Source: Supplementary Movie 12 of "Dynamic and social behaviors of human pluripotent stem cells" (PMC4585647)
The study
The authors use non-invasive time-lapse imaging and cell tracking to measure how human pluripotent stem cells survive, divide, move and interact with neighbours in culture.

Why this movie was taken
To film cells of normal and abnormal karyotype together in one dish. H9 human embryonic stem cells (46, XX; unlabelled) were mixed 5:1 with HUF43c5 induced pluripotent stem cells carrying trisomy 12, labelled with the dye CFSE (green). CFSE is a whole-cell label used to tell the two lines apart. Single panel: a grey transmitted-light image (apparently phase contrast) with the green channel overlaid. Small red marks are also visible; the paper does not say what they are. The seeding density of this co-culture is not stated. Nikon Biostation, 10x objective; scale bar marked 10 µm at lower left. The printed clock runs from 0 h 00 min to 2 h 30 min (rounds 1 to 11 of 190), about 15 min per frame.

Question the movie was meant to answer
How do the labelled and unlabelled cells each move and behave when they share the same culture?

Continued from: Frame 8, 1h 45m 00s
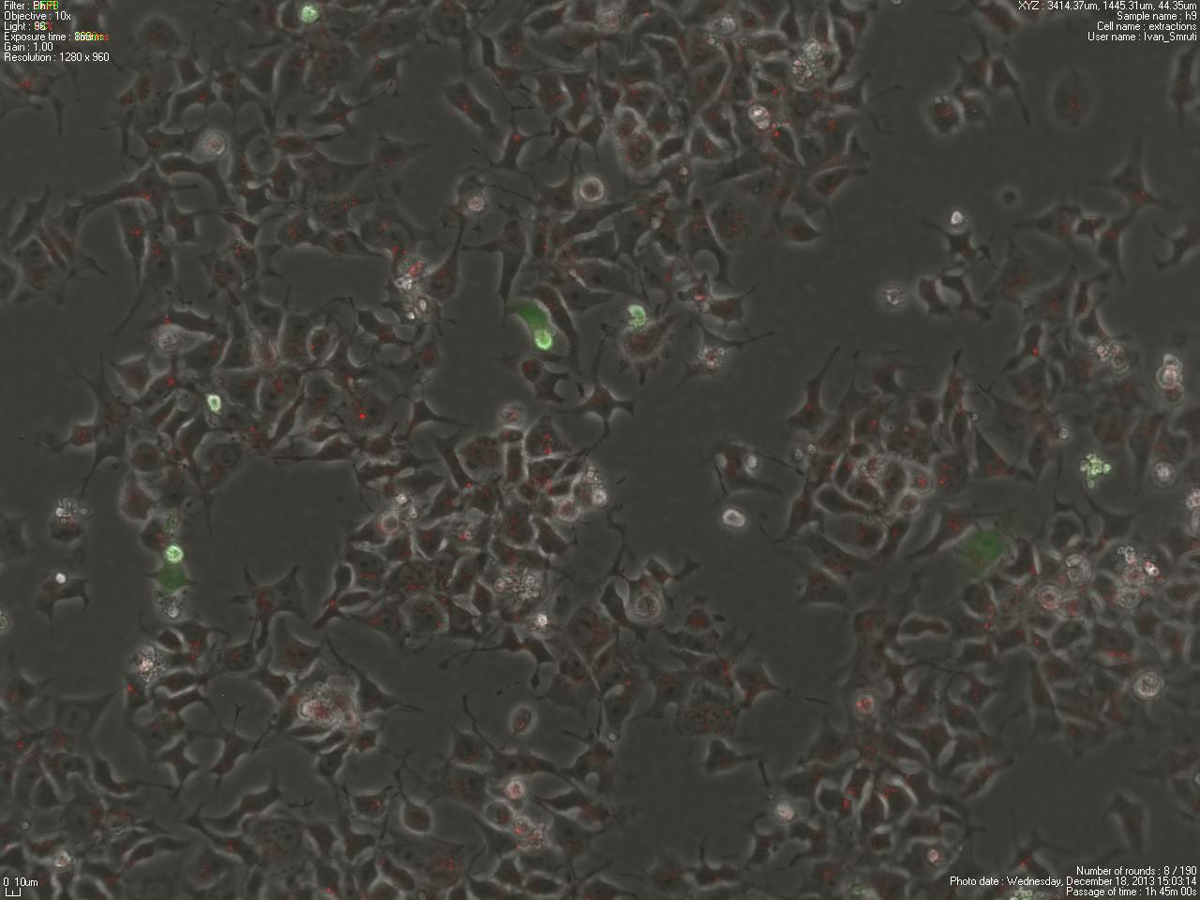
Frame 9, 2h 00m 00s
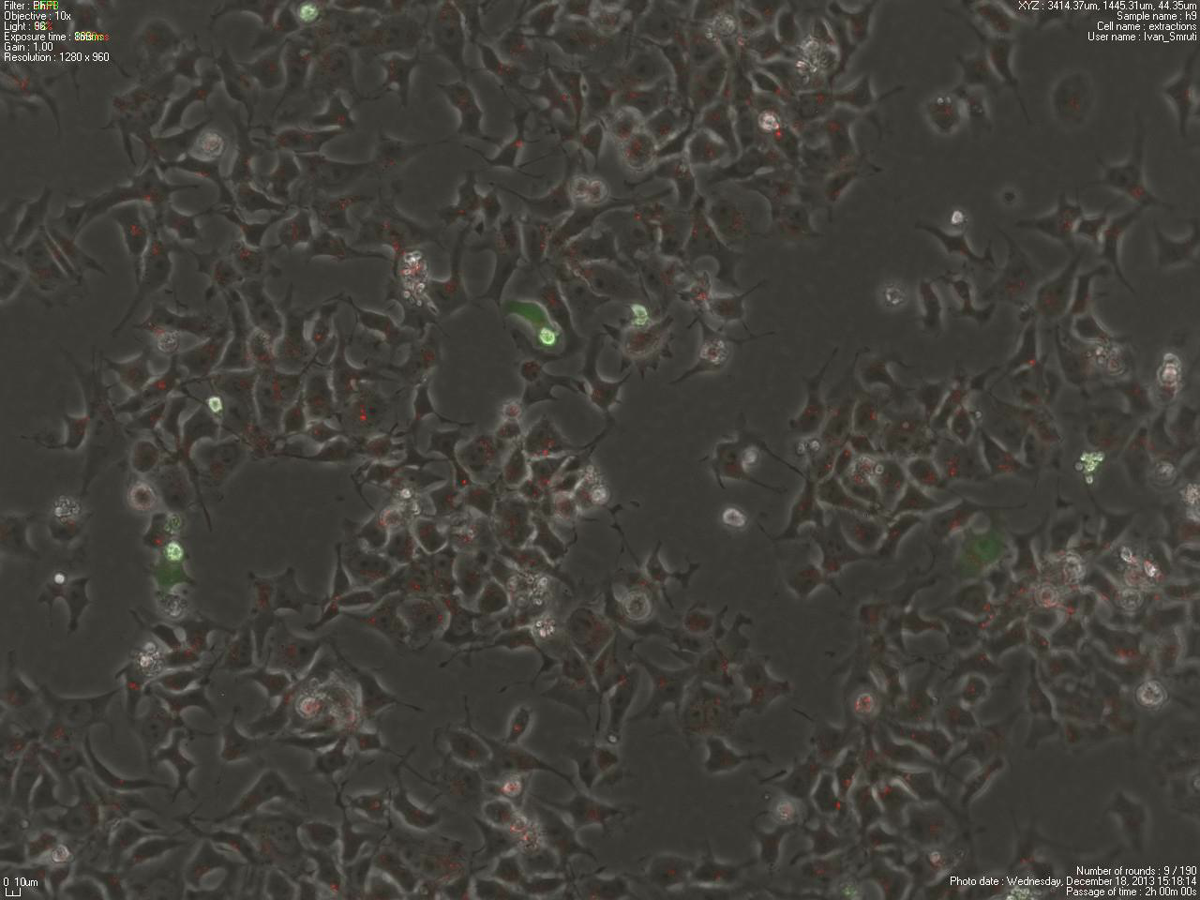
An H9 cell is now dividing: the smooth sphere near the upper cluster, round through the last two frames, has become two joined lobes. That settles the earlier uncertainty in favour of mitosis, since an actomyosin ring pinching one body into two similar halves fits cytokinesis better than irregular blebbing. Another H9 cell, flat just above the left-hand labelled group, has rounded into a smooth sphere and may also be entering mitosis, though detachment remains possible.

Contraction takes the other form elsewhere. The bright heap at the right edge of the upper-left patch has broken into many small lobes, and a compact cell at the lower right of the central patch has become knobbly, suggesting blebbing or early apoptosis.

The trisomic cells barely travel, and they diverge in shape. The lower cell of the CFSE pair has shrunk into a small, bright-rimmed body like the compact one in the upper-left patch, which suggests collapse more than recovery. The dim left-hand cell keeps its corners, and the one beside the right-hand cluster is at its broadest so far. The isolated cell's lobes have clumped without re-forming a smooth body, which still favours death.

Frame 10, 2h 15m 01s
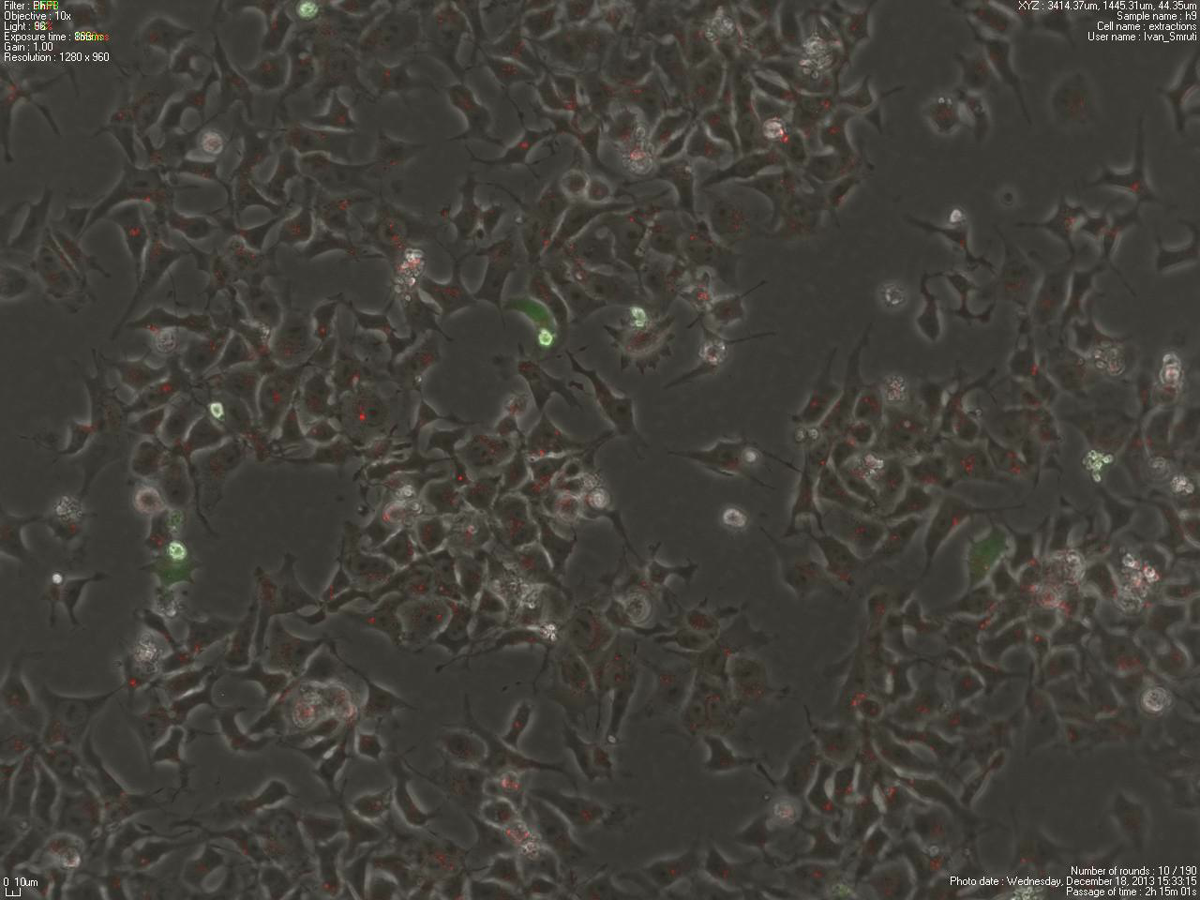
The dividing H9 cell is completing mitotic exit: its two halves near the upper cluster are now dimmer and broader, as daughters look when integrin adhesions re-form and the stiff mitotic cortex relaxes. They remain side by side; whether they have fully separated cannot be seen. Rounding does not always mean division, because another round H9 cell in the lower part of the right-hand patch has flattened with no visible split. The newer sphere above the left-hand labelled group stays round and undivided.

H9 cells are also polarising. The once-boxy cell in the gap is now a spindle with processes at both ends, one of them the strand to the right-hand patch, and cells between the upper cluster and central patch have elongated, probably through actin protrusion and traction at opposite ends. By contrast, a cell at the top of the right-hand patch and a smooth two-cell heap on the upper cluster have become knobbly.

Among trisomic cells, the one beside the right-hand cluster has begun to retract, its broad outline narrowing to an angular wedge as adhesions along its sides probably let go. The isolated one's lobes have loosened again without recovery, still favouring death.

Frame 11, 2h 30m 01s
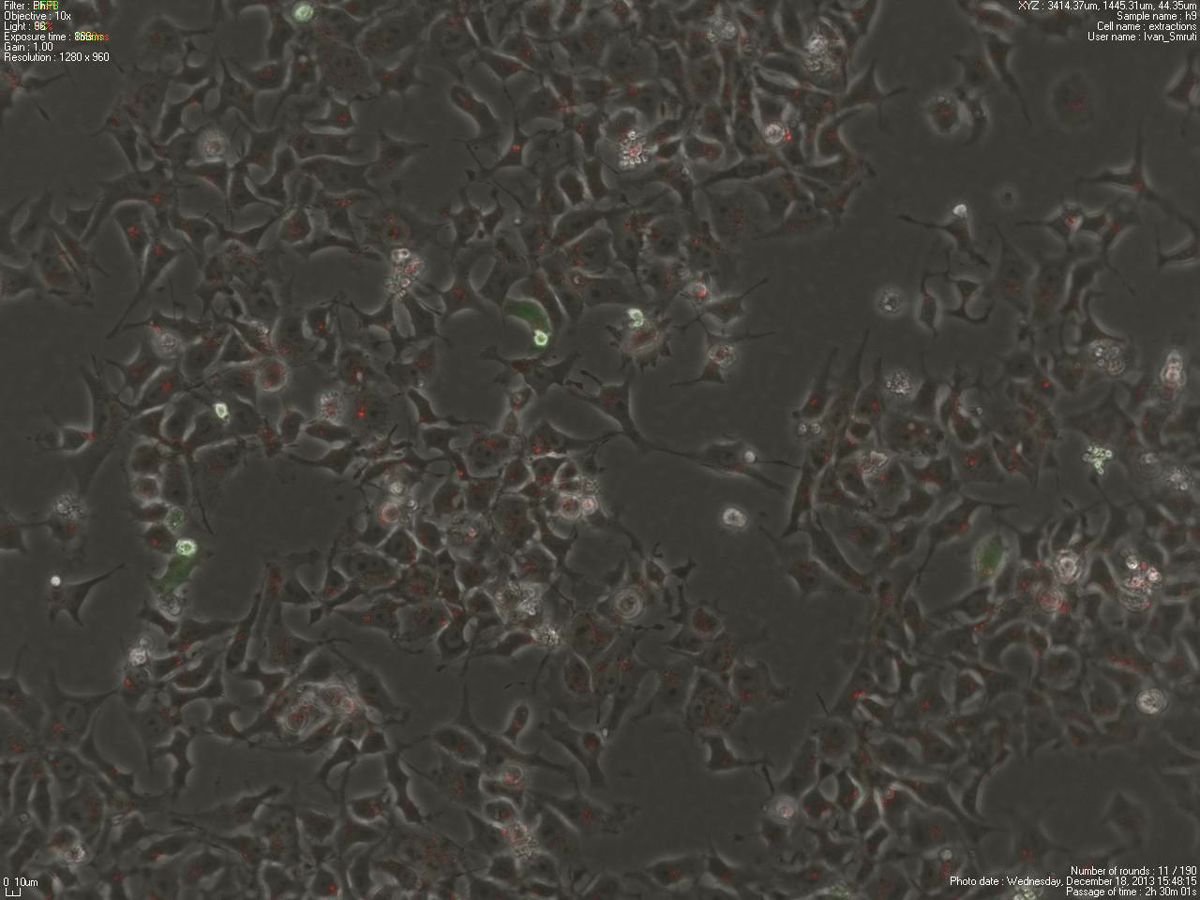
The H9 daughters born near the upper cluster have respread: their two rounded halves have given way to flat, angular cells, as integrin adhesions rebuild after mitosis. The older sphere above the left-hand labelled group may have divided too, because a smaller, dimmer rounded body now lies against a flat strip of cell where the sphere stood; crowding prevents confirmation. Nearby in the upper-left patch, two flat H9 cells have rounded within 15 minutes in different ways. One is now a smooth sphere, suiting mitotic entry, while its neighbour is studded with knobs, more like contractile blebbing or early apoptosis. The knobbly heap on the upper cluster has broken into sharper, brighter beads.

The spindle-shaped H9 cell in the gap, still tied to the right-hand patch by its strand, now appears to meet a long process from the star-shaped cell above the central patch. Individual cells may thus be bridging the two patches, although earlier retractions warn that this may not last.

The CFSE cell beside the right-hand cluster has shrunk by a further third into a small oval, continuing its loss of adhesion. The dim left-hand CFSE cell instead stretches into a longer, slanted shape. The isolated CFSE cell stays lobed, still favouring death. Too few labelled cells remain for a karyotype comparison.

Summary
Human pluripotent stem cells build colonies by gripping matrix through integrins and neighbours through E-cadherin, while actin protrusion competes with actomyosin contraction. At 0h 00m many H9 cells were round or heaped. By 0h 15m many had flattened, and by 0h 45m angular cells with long processes filled much of the patches, probably completing recovery from plating or handling. Patches then approached one another more by reaching than by whole-cell travel. A star-shaped cell reached the right-hand patch at 1h 15m and drew its body in by 1h 30m, but stayed tied to the patch by a thin strand. That cell became a spindle at 2h 15m and at 2h 30m appeared to meet a process from a cell above the central patch, so single cells may bridge the two patches.

Contraction persisted alongside spreading, with blebbing in both lines, reversible in some cells. One H9 cell rounded at 1h 30m, split into two lobes at 2h 00m and gave flat daughters by 2h 30m. CFSE cells repeatedly spread and contracted but stayed within about 15 µm of their starting places.

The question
The movie answers this partly. Both lines attach, spread, bleb and touch neighbours in the shared culture. H9 cells spread broadly, extend long processes, join patches and divide (0h 00m to 0h 45m; 2h 00m to 2h 30m). CFSE cells mostly change shape in place, and they differ among themselves. The dim left-hand cell spreads from 1h 15m and stays spread. The cell beside the right-hand cluster broadens by about half between 0h 15m and 2h 00m, then contracts. The upper-left cell and the lower cell of the pair end as small, bright-rimmed bodies, and the isolated cell remains lobed from 0h 45m. No labelled division is evident. The labelled cells seem less expansive, but only about ten are visible, 15-minute intervals miss fast movement, and labelling is confounded with line. A karyotype effect cannot be concluded.

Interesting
First, recovery from blebbing did not guarantee lasting attachment. The CFSE cell in the upper-left patch was lumpy at 0h 15m, angular at 0h 30m and a shrunken body from 1h 45m. In other work on freshly plated human embryonic stem cells, most blebbing cells attached and stayed attached, but some attached, detached and then blebbed apoptotically, with brighter, slower blebs [PMC6414319]. I am confident of the shape changes, less so of the fate. Faster imaging with a caspase reporter, with and without myosin inhibition, would separate contractile blebbing from apoptosis.

Second, CFSE signal fell in every labelled cell, not only in spread ones. By 2h 30m it was about 15% of its starting value in the isolated cell, the lobed cell near the upper cluster and the upper-left cell, and about 25 to 50% in the right-hand cell, the pair and the left-hand group. Thinning cannot explain loss from compact cells, so bleaching, perhaps with leakage from damaged cells, is more likely. Dim trisomic cells might pass as H9. I am confident of the fading, though the displayed overlay makes the percentages approximate. A genetic label and unilluminated controls would test it.

Third, several labelled cells stayed compact while most H9 cells spread. In the paper's movie of the trisomic line alone, seeded sparsely, unlabelled cells both bleb and form crawling spindles, so compactness is not a fixed trait of the line. Trisomy, line background, dye or light damage could contribute; I have low confidence in any one cause. Swapping the labels and comparing isogenic diploid and trisomic lines, with and without excitation light, would separate them.

